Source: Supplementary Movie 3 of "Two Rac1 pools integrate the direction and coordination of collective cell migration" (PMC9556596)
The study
Border cells are a small cluster of epithelial cells that migrates as a group inside the fly egg chamber. The authors image dissected egg chambers live and use light to switch the small GTPase Rac on or off in chosen parts of single cells, asking how Rac takes part in steering and coordinating the group.

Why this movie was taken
It is one of the local Rac inhibition experiments. The border cells express PA-RacT17N, a photoactivatable dominant-negative Rac that inhibits Rac where blue light falls, and LifeAct-RFP, which labels F-actin (shown in grey, brighter means more signal). Blue light was aimed at the protrusion of the leader border cell, in a spot about 5 µm wide, every 30 s; the legend says dotted circles mark the lit region. Single panel, spinning-disk confocal, 3D stacks taken every 30 s; 41 frames, printed clock 0' to 20' (minutes). Scale bar 10 µm.

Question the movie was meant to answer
Does inhibiting Rac locally at the leader cell's protrusion affect F-actin and shape in that cell and in the rest of the group, and if so, how?

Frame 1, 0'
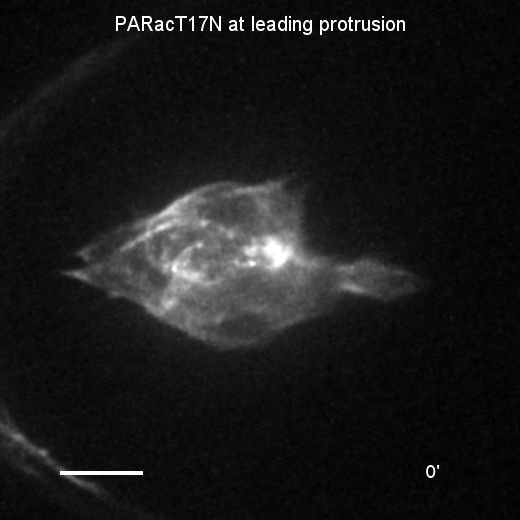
Border cells are follicle cells that leave the anterior epithelium of the egg chamber and squeeze between the germline nurse cells toward the oocyte, carrying two non-motile polar cells in their midst. From other work, guidance ligands from the oocyte act through PVR and EGFR to activate Rac, which drives actin-based protrusion (PMC6718686). E-cadherin coupling suppresses follower protrusions, and F-actin and myosin II are enriched at the outer edge of the group (PMC7200163). The experiment will activate dominant-negative Rac only in the leader's protrusion, testing whether that front also controls its neighbours.

At 0' the cluster is polarised and still compact. One leader extends a protrusion roughly 15 µm long, with a narrow neck and a wider, F-actin-lined end, away from the curved anterior edge of the chamber, so presumably toward the oocyte. LifeAct also marks the outer cortex and internal arcs, probably cell contacts and the boundary of the polar cells. The strongest F-actin focus lies inside the cluster near the base of the protrusion; it may be a junctional or apical actin patch. Followers show only a small pointed corner beside the leader and short tapering tails at the rear. No lit region is marked and nothing shows when the light first came on, so 0' serves as a reference state rather than a proven unlit baseline.

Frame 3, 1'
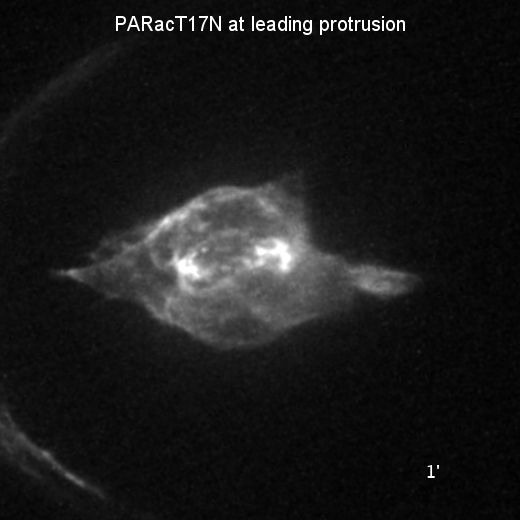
The leader's protrusion is beginning to slim, but it has not collapsed. Its tip holds almost the same position over this minute, while the wider end thins from about 5 to 3.5 µm and its two F-actin-lined edges draw together into a denser core. Less Rac-driven branched actin holding the sides apart would fit, but protrusions also fluctuate on their own and no lit-region circle is visible yet, so I would not attribute this to Rac inhibition.

Inside the cluster, F-actin builds up in a second focus at the rear of the central, presumably polar-cell, territory. It strengthens step by step until it rivals the front focus, which loosens into a branched patch. This is probably actin rearranging at the border cell–polar cell contacts, perhaps with actomyosin, though movement in depth could contribute. Of the two rear tails, one frays and the other stays drawn out, as in ordinary tail turnover. No follower has made a new major protrusion, so the leader still dominates.

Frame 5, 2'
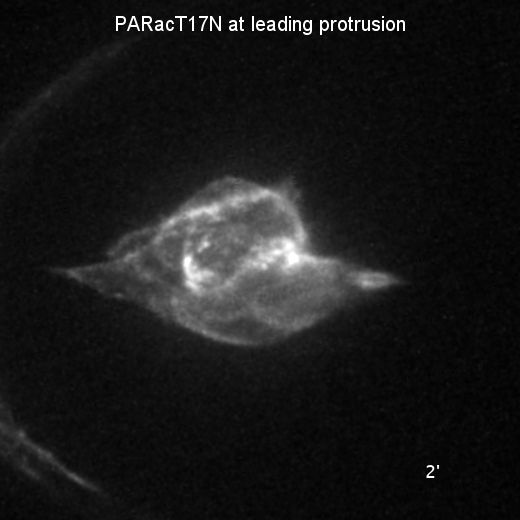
The leader is now losing its protrusion in length as well as width. The tip draws back roughly 2 µm in two similar steps, and the blunt end narrows to a sharp spike, with its remaining F-actin concentrated in a short core. When branched assembly no longer offsets cortical tension and actin turnover, a protrusion should shrink this way, as expected if Rac is being blocked there. Still, no lit-region circle is visible, and spontaneous retraction could look the same.

The rest of the group is also reshaping. The follower beside the leader rounds up at its front, its F-actin edge becoming a smooth, bright arc while its pointed corner shrinks. The front focus spreads into a band reaching the leader–follower junction, and the rear focus becomes a crescent around the presumed polar cells. Cortical contraction transmitted through cell contacts could explain this, although rotation or movement in depth could too. No follower has yet extended a competing major protrusion.

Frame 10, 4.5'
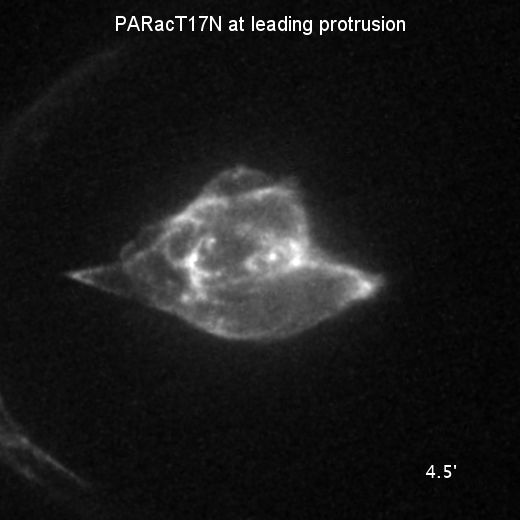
The leader has now lost its distinct protrusion: the neck and thin spike are drawn back into the cell body, leaving a broad cone whose tip sits roughly 2 µm behind its position at 2'. Most of the shortening comes early, about 2 µm in the first half minute, followed by a partial, faint re-extension of about 1 µm and a slower withdrawal. This fits weakened Rac-driven assembly under continued cortical tension, but no lit region is marked. F-actin is not abolished, because by 4' it gathers along the leader's follower-facing edge and then at its tip, perhaps as contractile bundles or renewed assembly.

At the leader–follower junction, F-actin flares at about 3' and then fades, suggesting a transient contractile pulse; myosin was not imaged. The rear crescent lasts longer before breaking into branches. The rear tail shortens slightly, by about 1 µm, while flank cells bulge outward in small rounded lobes. The group is therefore compacting along its axis and reshaping beyond the leader, without a new major follower protrusion.

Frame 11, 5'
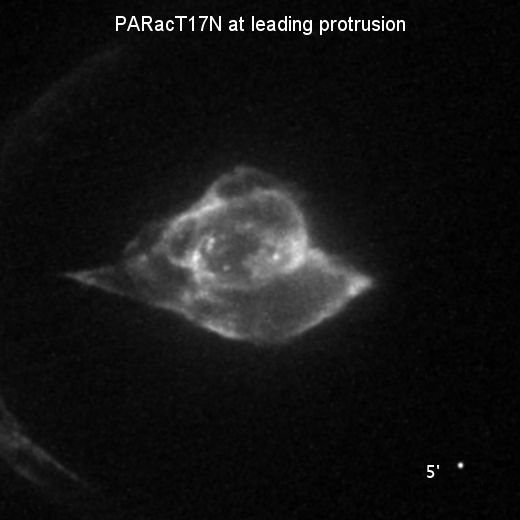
The leader is still being drawn in: its tip withdraws by roughly another 1 µm in this half minute, and the remaining cone becomes shorter. F-actin redistributes within that cell rather than disappearing. Relative to the rest of the group, it thins along the follower-facing edge, persists as a blunter cap at the tip, and marks the opposite, outer edge, which straightens and gives the cell body a more angular outline. This could be cortical actin under tension taking over from protrusive actin, although myosin was not imaged and no lit region is marked.

The neighbouring follower rounds further. Its cortex now forms a smooth, almost continuous arc, and the foci near the leader junction look broader. The rear crescent is slightly weaker. This whole frame is dimmer, including areas outside the cells, so the apparent loss of F-actin in the group is mostly a display effect and only relative differences count. The rear tail keeps its length and no follower sends out a major protrusion, so losing the leader's extension has not yet produced a replacement leader.

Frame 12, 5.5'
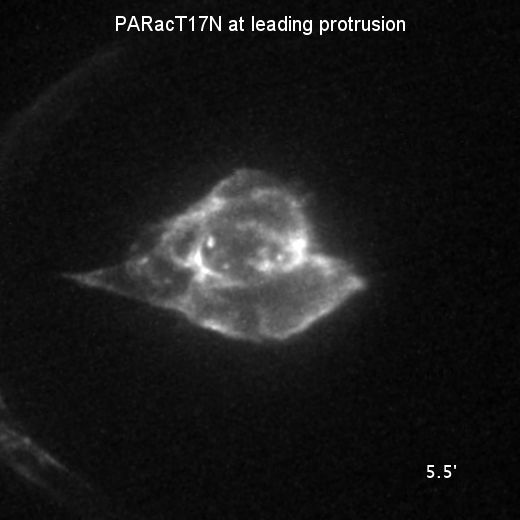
The leader keeps shortening. Its tip draws back roughly another 1 µm and the F-actin cap there thins, while the outer edge stays straight and F-actin-rich. Protrusive assembly is apparently still not offsetting cortical tension, although no lit region is marked, so the link to Rac inhibition remains an inference.

Within the group, F-actin is concentrated at cell contacts. A compact focus strengthens modestly where the neighbouring follower meets the base of the leader, and a sharp concave arc stands out at the rear of the presumed polar cells. This could be another small contractile pulse, but the 5' frame was dimmer as a whole, so much of the apparent gain is not biological.

The follower's smooth front arc becomes patchier and carries a few very fine, short projections. These may be exploratory filopodia, too small to count as a new leading protrusion. The rear tail is essentially unchanged, so the shortening is still mainly at the front.

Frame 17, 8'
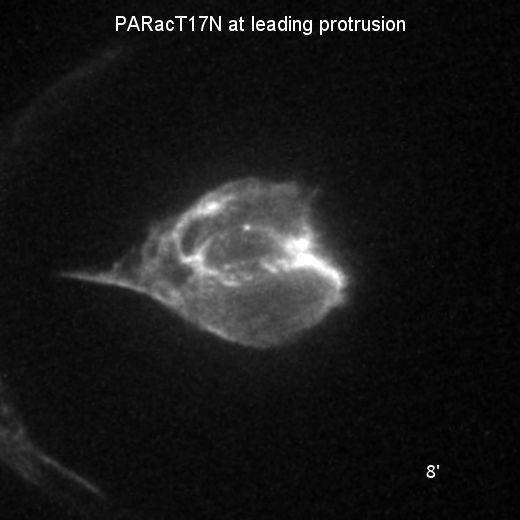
The leader has become blunt-fronted, and its F-actin has shifted toward the neighbouring follower. After a small re-extension at about 6.5', its tip draws back roughly 2 µm overall. F-actin breaks up along the straight outer edge, which then bows outward, so the cortical reinforcement there was temporary. From 7' a thick F-actin band runs from the follower junction to the tip, probably contractile cortex or junctional actin. Strong local F-actin is therefore compatible with retraction, though myosin and Rac activity are not imaged and no lit region is marked.

The follower renews its small front corner rather than starting a new leading protrusion. A faint fringe appears beyond its smooth arc and by 8' forms an angular front with fine spikes, but it projects only about 1 µm beyond the outline at 5.5', much like the corner already present at 0'. It could also be an overlapping cell coming into view, so it is not evidence of release from leader dominance. At the rear, the tail thins into a straight F-actin strand without retracting, suggesting it remains anchored.

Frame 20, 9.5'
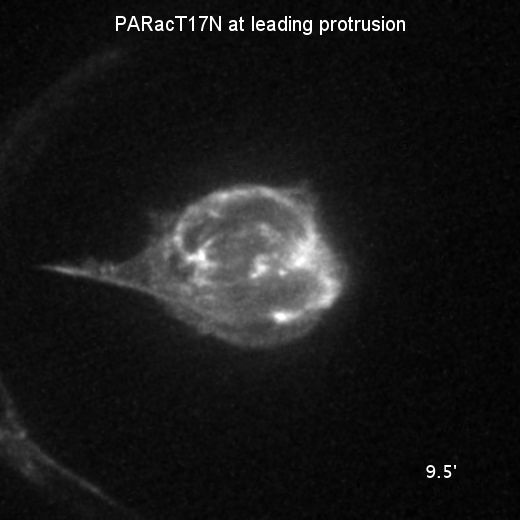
The leader's front has stopped withdrawing, and its cortex is now being rearranged around a nearly stationary tip. The thick F-actin band between the follower junction and the tip comes apart first, leaving a strong junctional focus at 8.5' that then disperses. Meanwhile F-actin builds along the leader's opposite front edge, forms a hooked band by 9', and breaks into a compact patch plus a tip accumulation by 9.5'. A fainter rounded margin lies outside this band, so it may mark a cell contact, or a contracting cortex seen over another cell. This sequence resembles a travelling cortical contraction, but myosin is not imaged.

The follower's angular corner loses its fullness as a smooth F-actin arc re-forms, leaving only fine spikes there, so no follower front is being sustained.

The rear cell's tail instead lengthens by about 2 µm, around half of it in the last half minute, while the leader tip stays put. This suggests active rearward extension rather than passive stretching, but the tail made swings of 1 to 2 µm earlier too, so ordinary tail turnover is equally possible.

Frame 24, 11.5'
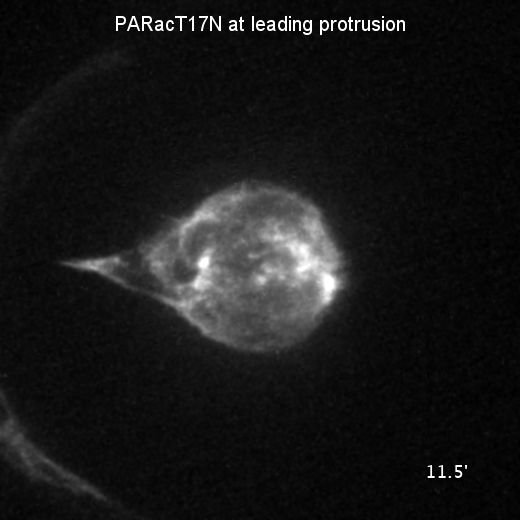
The cluster is rounding up: the leader fails to rebuild a protrusion, and the rear cell withdraws the tail it had just extended. The leader's outer-edge F-actin band disperses by 10.5', while F-actin concentrates at the tip in a small nub. A band joins this tip to the follower junction by 11', then separates again as the nub flattens into an F-actin cap. This looks like brief protrusive assembly that failed, or another cortical contraction; myosin and Rac activity are not imaged.

The follower's arc first straightens into facets, then loses its corner and strong F-actin edge, leaving a smooth curve. No replacement leader emerges.

The tail tip retracts by about 2 µm, slowly at first and fastest in the last half minute, so the rearward extension at 9.5' was short-lived. Its base thins into strands around a darker gap, F-actin gathers near its tip, and a rounded cell margin appears between tail and cluster. The rear cell is probably shifting from extension to cortical tension, whether through coupling to the leader or ordinary tail turnover.

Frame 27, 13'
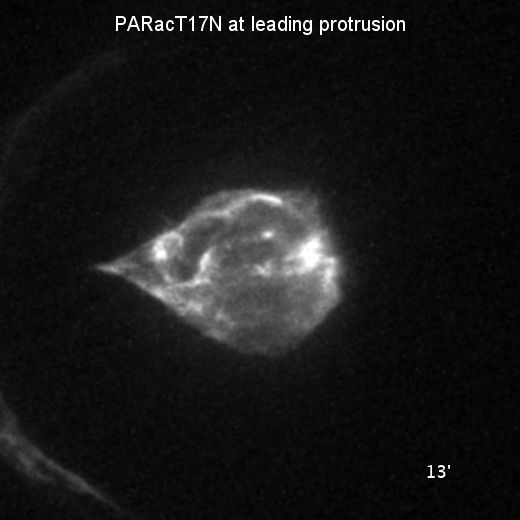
The rear cell keeps pulling in its tail. The tip moves toward the cluster by about 4 µm, nearly half of it in the first 30 s, and the strands around the gap merge into a broad cone. This supports my reading of a switch from extension to cortical tension, perhaps after adhesion was released. Beside the cone, a diffuse margin condenses into an F-actin focus and then a small ring, possibly a folding cortex or a contracting cell contact.

The leader still does not re-protrude. F-actin peaks at the follower junction around 12' to 12.5' while the tip cap weakens into a thin front edge, so its actin is now mainly junctional.

The follower rebuilds a strong cortical arc by 12.5', which shifts inward and kinks by 13', leaving faint lobes outside it. This suggests local contraction, with the lobes being blebs, weak protrusions or an overlapping cell. The cluster is thus becoming angular rather than simply rounding up as I said at 11.5'. These changes fit tension spreading across the group, though neither tension nor Rac activity is measured.

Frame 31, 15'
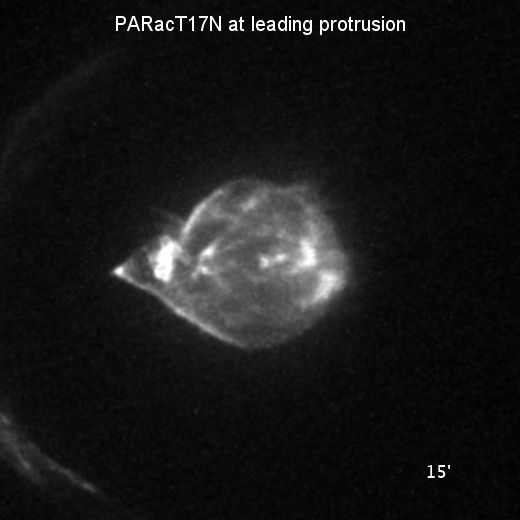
The rear cell now concentrates F-actin as its tail resumes shortening. The tail tip holds nearly still until 14', while its base narrows into a neck and its end turns blunt. It then withdraws by roughly 2 µm as F-actin brightens at the tip and along one edge. The ring at its base collapses into a dense patch by 14.5', favouring a contracting contact or cortex over a stable ring, and the neighbouring flank bulges to form a notch beside it. Actomyosin contraction is plausible, but myosin is not imaged.

The leader's tip barely moves. F-actin spreads as a curved band along its outer front edge at 13.5' to 14', then gathers into a front patch, while the junctional focus persists. Actin assembly therefore continues without rebuilding the large protrusion.

The follower loses its strong inner arc and shows a smoother, fuller outline, so the angular shape at 13' was transient. Still no replacement leader emerges; with Rac activity unmeasured, suppression of followers through the leader remains unproven.

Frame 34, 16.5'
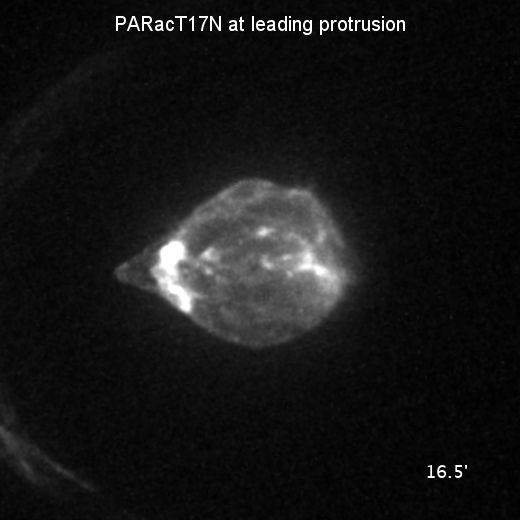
The rear cell is now concentrating F-actin across the base of its tail rather than at the tip. The dense basal patch compacts and intensifies through 16', while the long F-actin edge along the adjoining flank breaks into patches. By 16.5' these have joined the first patch in a nearly continuous band. The tip fades and blunts but hardly moves, so the F-actin accumulation at the tip seen at 15' was transient. The notch beside the patch also flattens, and the flank straightens. A contractile band at a cell contact or in the cortex could produce this. Border cells are known from other work to use peripheral actomyosin, but myosin is not imaged, and little shortening accompanies the band so far.

At the leader, the front patch and junctional focus merge into a strong focus by 16', then thin into a branched line by 16.5'. The front rounds without advancing and no follower takes over, so F-actin is rising strongly at the rear, far from the original leading protrusion. Whether Rac inhibition causes this remains unproven.

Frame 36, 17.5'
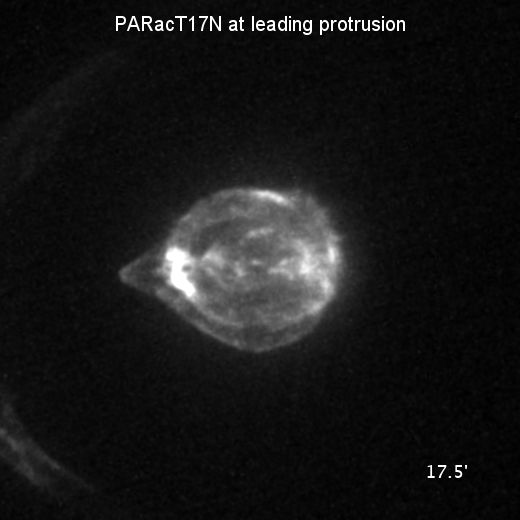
The rear of the cluster appears to tighten locally while its front becomes rounded. The F-actin band at the base of the rear tail shortens from about 9.4 to 7 µm, mostly in the first half minute, and moves slightly toward the cluster centre. Contraction would explain this, but the band also loses about a quarter of its F-actin signal, so disassembly fits too; myosin is not imaged. The tail tip barely follows, while the adjoining flank bulges and a notch re-forms beside the tail.

At the leader, the branched line gives way to a focus at the front edge by 17'. By 17.5' this has spread into a patchy cortical rim, and the pointed front has drawn back by less than 1 µm to become rounded. F-actin also builds into a short cortical arc on the follower-side flank, and an inner arc appears along the opposite flank. That arc may be contracting cortex or the edge of an overlapping cell.

Strong cortical F-actin now lies on several sides, and no cell takes over protrusion. The cluster's outlined area does not change, so this is local reshaping rather than a measurable shrinking of the whole group, and the link to Rac inhibition remains an inference.

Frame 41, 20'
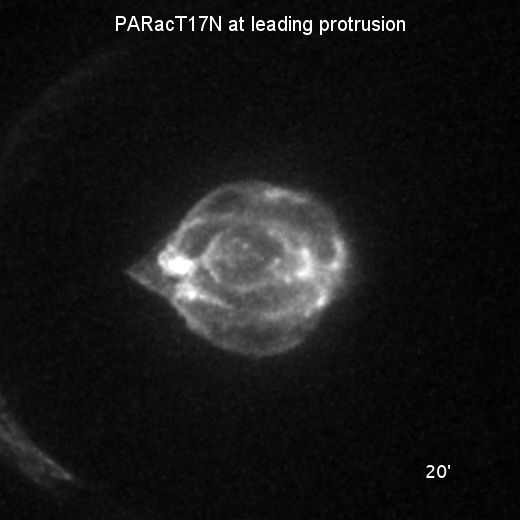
The cluster ends rounded, without a lasting leading protrusion, and its strongest F-actin is still at the rear. The band at the tail base condenses into a round focus with a trailing strand by 18', then splits into two foci by 19'. By 20' one persists while the other loosens into a streak running inward. This fits a contracting cable that breaks up, though myosin is not imaged; the tail thins and its tip shortens by only about 1 µm.

At the front, a faint, F-actin-poor strip widens until 19', mainly because the F-actin-rich edge behind it pulls back while the outline advances by only about 1 µm. An F-actin rim then forms at the outline, which settles back slightly. This could be a small bleb, a failed protrusion or an overlapping cell. The flank cells bulge, widening the cluster slightly while its outlined area stays nearly constant. An F-actin outline around the presumed polar cells becomes clearer, perhaps partly through depth.

Over 20 minutes, leader retraction was followed by F-actin and shape changes across the group, consistent with Rac at the leader's front coordinating its neighbours. Without a control here, causation remains unproven.

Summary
Border cells migrate as one unit because their protrusions, cell contacts and cortical actomyosin are coupled. From other work, guidance receptors activate Rac, which drives the actin-based leading protrusion (PMC6718686). At 0' one leader holds a protrusion about 15 µm long and followers protrude little. That protrusion thins by 1' and shortens from 2'. It is a cone by 4.5', and by 9.5' its tip lies roughly 7 µm behind its start. The leader's F-actin persists, moving between tip, edges and follower junction; its outer edge brightens repeatedly, near 5.5', 9', 13.5' and 17'. A follower keeps only a small spiked corner, present from 0' and renewed near 7' to 8', and never builds a front. The rear cell extends its tail by about 2 µm by 9.5', then withdraws it by roughly 8 µm by 15', while F-actin concentrates at its base. By 20' the cluster is rounded, shortened from about 43 to 29 µm at nearly constant width, with its strongest F-actin at the rear and no new leader.

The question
The movie answers this partly. In the leader, the targeted protrusion collapses (0', 4.5', 9.5') and is not rebuilt (15', 20'), while F-actin redistributes rather than disappears. In the group, followers round up, the rear tail retracts and strong F-actin accumulates far from the original protrusion (15', 20'). This is what I would expect if Rac at the leader's front maintains the protrusion and influences cells behind it. The companion movie, with Rac inhibited at the leader's F-actin cable, differs: there a neighbouring cell builds a large new protrusion by 10' to 14'. So PA-RacT17N and light do not by themselves stop followers protruding, and the outcome may depend on which leader structure is hit. In an untreated cluster from the same study the protrusion persists, but only over 200 s. Each condition is one cluster, no light-insensitive control is shown, no lit-region circle is visible, and neither Rac nor myosin activity is imaged here. Spontaneous retraction, or stray light acting on other cells, remains possible.

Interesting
1. The rear response is late. The tail lengthens by about 2 µm by 9.5', after the leader has largely retracted, then shortens by about 8 µm by 15'. The extension is little larger than the tail's earlier swings, so it may be ordinary turnover; the retraction is far larger than anything before it. A causal link to the leader is uncertain. Tail lengths should be compared across lit and control clusters.

2. F-actin forms a dense patch at the tail base by 15', becomes a band by 16.5' that shortens by about a quarter by 17.5', then condenses and splits. This suggests a contractile cable, but the band also loses F-actin as it shortens, so disassembly is an alternative. Imaging myosin light chain with F-actin, and cutting the band by laser, would test it.

3. An F-actin-poor strip at the front widens until 19', then gains an F-actin rim. The outline advances by only about 1 µm while the F-actin edge behind it recedes. A small bleb is possible, which would imply raised cortical tension or weak membrane attachment, but confidence is low because an overlapping cell could look similar. A membrane marker, faster imaging and Rho-kinase inhibition would help.

